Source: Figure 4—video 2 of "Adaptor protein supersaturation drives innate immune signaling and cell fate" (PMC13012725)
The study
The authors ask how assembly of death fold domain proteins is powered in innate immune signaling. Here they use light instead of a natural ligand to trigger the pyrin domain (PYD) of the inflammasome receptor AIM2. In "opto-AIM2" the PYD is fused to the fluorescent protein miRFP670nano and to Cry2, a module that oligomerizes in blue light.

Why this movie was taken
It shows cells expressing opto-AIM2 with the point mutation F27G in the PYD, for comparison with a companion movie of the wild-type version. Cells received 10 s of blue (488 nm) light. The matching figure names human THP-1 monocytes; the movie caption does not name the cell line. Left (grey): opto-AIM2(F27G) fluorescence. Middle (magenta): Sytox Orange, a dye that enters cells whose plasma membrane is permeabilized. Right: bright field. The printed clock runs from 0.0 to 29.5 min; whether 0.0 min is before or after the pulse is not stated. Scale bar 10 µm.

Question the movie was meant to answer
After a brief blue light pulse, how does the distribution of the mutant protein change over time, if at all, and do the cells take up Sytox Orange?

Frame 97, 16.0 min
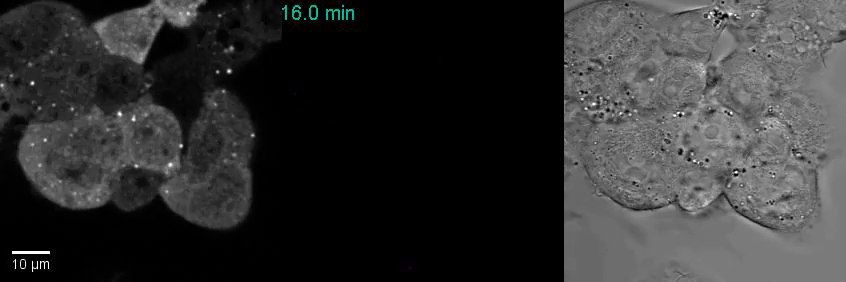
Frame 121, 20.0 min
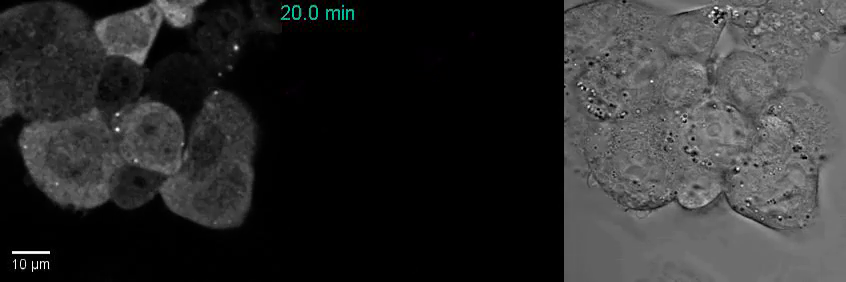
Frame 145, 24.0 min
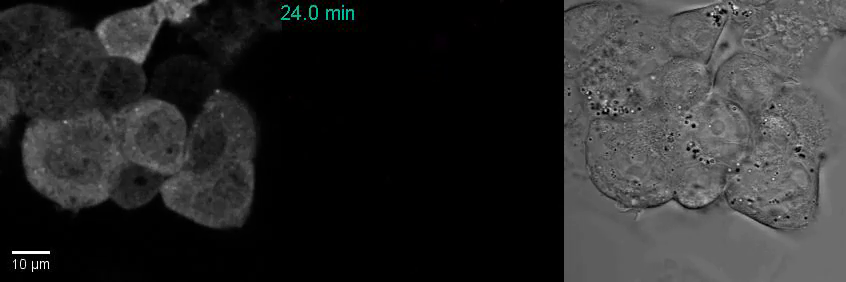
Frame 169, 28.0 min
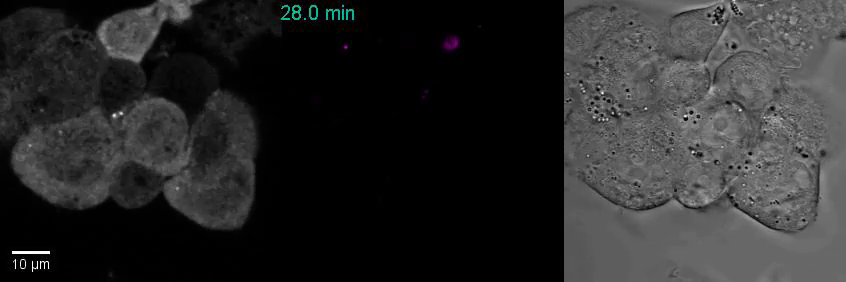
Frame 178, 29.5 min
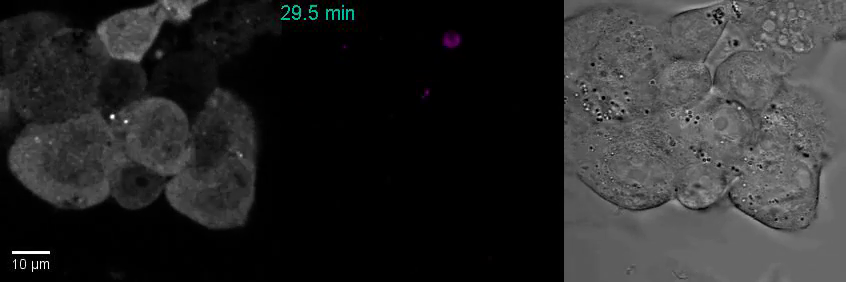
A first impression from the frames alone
The longest-lived mutant puncta lie in or beside groups of refractile granules. Seen: the bright puncta that outlast the rest, and return at 28-29.5 min, fall at about the position of the refractile granule group at the round cell's upper-left border in bright field. They separate while the granules also rearrange. Puncta at the lower side near 21 and 25 min lie close to the granule string there. The late puncta of the dim upper left cell at 10-12 min also fall in a granule-rich area. Match is by eye, to roughly 1-3 µm. The granules are not bright in the receptor channel at 0.0 min, which argues against plain autofluorescence. Inference: the residue that Cry2 reversion does not release may be held on or inside an organelle (lysosome, autophagosome or lipid droplet), which would make it a clearance route rather than a PYD seed. Chance is a real alternative because granules crowd the perinuclear cytoplasm, and the persistent upper right puncta have no obvious granules.

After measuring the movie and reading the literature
Longest-lasting mutant dots are not on granules
A few late light-induced protein dots sit about a micrometre from granules in one cell, but none of the six longest-lasting late dots does, and dots followed for three or more sightings are on granules no more often than chance; a weak tendency to lie nearby remains unexplained.

The tests this claim needs are organelle identity, z position and independent fields, and none can be run: the movie has one plane, no organelle label and is the only F27G movie. What can be tested is whether late puncta are closer to granules than chance, whether the longest-lived are closest, and whether the two move together.

After a brief blue pulse, opto-AIM2(F27G) forms many puncta that mostly disperse. At 28-29.5 min two or three bright puncta do sit at a granule group on the round cell's upper-left border, about 0.5-1.5 µm from the nearest granule, one fainter at 2.1 µm, mostly beside it. They are not a clear return: puncta come and go there from 14 min, probably by moving through focus (inference).

The longest-lived puncta are not the granule-associated ones. I linked 258 late detections into 97 tracks. Of the six longest, none had a median distance within 1.5 µm of a granule; they lay 3-7 µm away. Of 15 tracks with five or more detections, five were within 1.5 µm, all in or around the round cell. Among tracks of three or more detections, 2 of 32 were within 0.8 µm, where 1.8 were expected.

Some measurements go the other way. Counting all tracks, 41 of 97 lay within 1.5 µm against 27.7 expected (p 0.024) and 16 of 97 within 0.8 µm against 8.7 (p 0.036). Tracks of three or more gave 13 of 32 within 1.5 µm against 7.5 (p 0.048), lost with stricter granules. Rotating round-cell detections gave an excess at 1.5 µm (0.46 against 0.29), rank p 0 to 0.057 depending on the centre. By detection, late overlap was 10.1% against 6.0% (p 0.06), in a test that registered a planted 5-10%. These tests are correlated, uncorrected and from one field. A weak nearness is therefore possible but unproven.

Co-motion was inconclusive: near-granule steps p 0.087 (34 steps), far steps p 0.26 (93 steps). The wild-type movie showed no excess. Granules were not bright in the receptor channel at 0.0 min, arguing against autofluorescence.

I judge chance closeness most likely (65%), shared cytoplasmic regions next (25%), organelle holding unlikely (8%). Cause and mechanism are untested. The source paper reports dispersal, not granules, in the passages, figures and supplements opened. The nearest opened paper, PMC6185936, shows induced particles reaching lysosomes, scored at 8 h with markers; CRY2clust reversal explains dispersal (PMC5482817). Nothing new is established.

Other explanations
1) Shared region (granules and late clusters both kept in the same parts of cytoplasm), about 25%. For: all-track excess at 1.5 µm (41 vs 27.7 of 97). Against: excess also appears at 0.8 µm in all tracks; absent in whole-field medians for strong granules (3.43 vs 3.21 µm).
2) Clusters held on or in an organelle (lysosome, autophagosome, lipid droplet), about 8%. For: 16 of 97 tracks within 0.8 µm (8.7 expected); near-granule steps follow the local bright-field shift slightly (correlation 0.27 and 0.22, 34 steps). Against: that co-motion is not significant (p 0.087; far puncta p 0.26, 93 steps), and tracks of three or more show no overlap excess, opposite to slow release by an organelle.
3) Autofluorescent granules, about 2%. Against: granule centres 0.98 of surroundings at 0.0 min. Two puncta already present at 0.0 min lie 1.3 and 1.7 µm from granules.
Misregistration could blur true overlap; a shallow receptor dip centred on granules early argues against a large offset, but a focus offset between channels is untested.

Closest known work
Nearest opened: PMC6185936 (passages). Chemically induced particles in HeLa recruit ubiquitin, p62 and LC3 and reach lysosomes, scored at 8 h. Same: induced multimers cleared through organelles. Differs: inducer, protein, time scale, and it has markers. Left as new here: nothing established; only an untested hint of F27G clusters near granules within 30 min.
PMC5482817 (opened, passages): CRY2clust clusters form within seconds and reverse when light ends; accounts for dispersal.
PMC10636019 (abstract only): Golgi-like or endosomal vesicles in ASC puncta after NLRP3 activation; different assembly.
PMC7053591 (abstract only): NLRP3 autophagic degradation in THP-1.

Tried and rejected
First whole-field null was contaminated by the scale bar and a textured cell, and is superseded by masked rigid shifts. Four threshold pairs tried; low p values scattered. Rotation null depends somewhat on the chosen centre (rank p 0 to 0.057). Receptor profile around granules shows no late peak (1.03 at centre, 1.02-1.03 at 2-4 px). Linking used at most 6 px per step, one-frame gap allowed; identities across 30 s may be wrong, and tracks are cut at 14.0 and 29.5 min, so lifetimes are lower bounds. Co-motion test ran but its sensitivity was not calibrated.

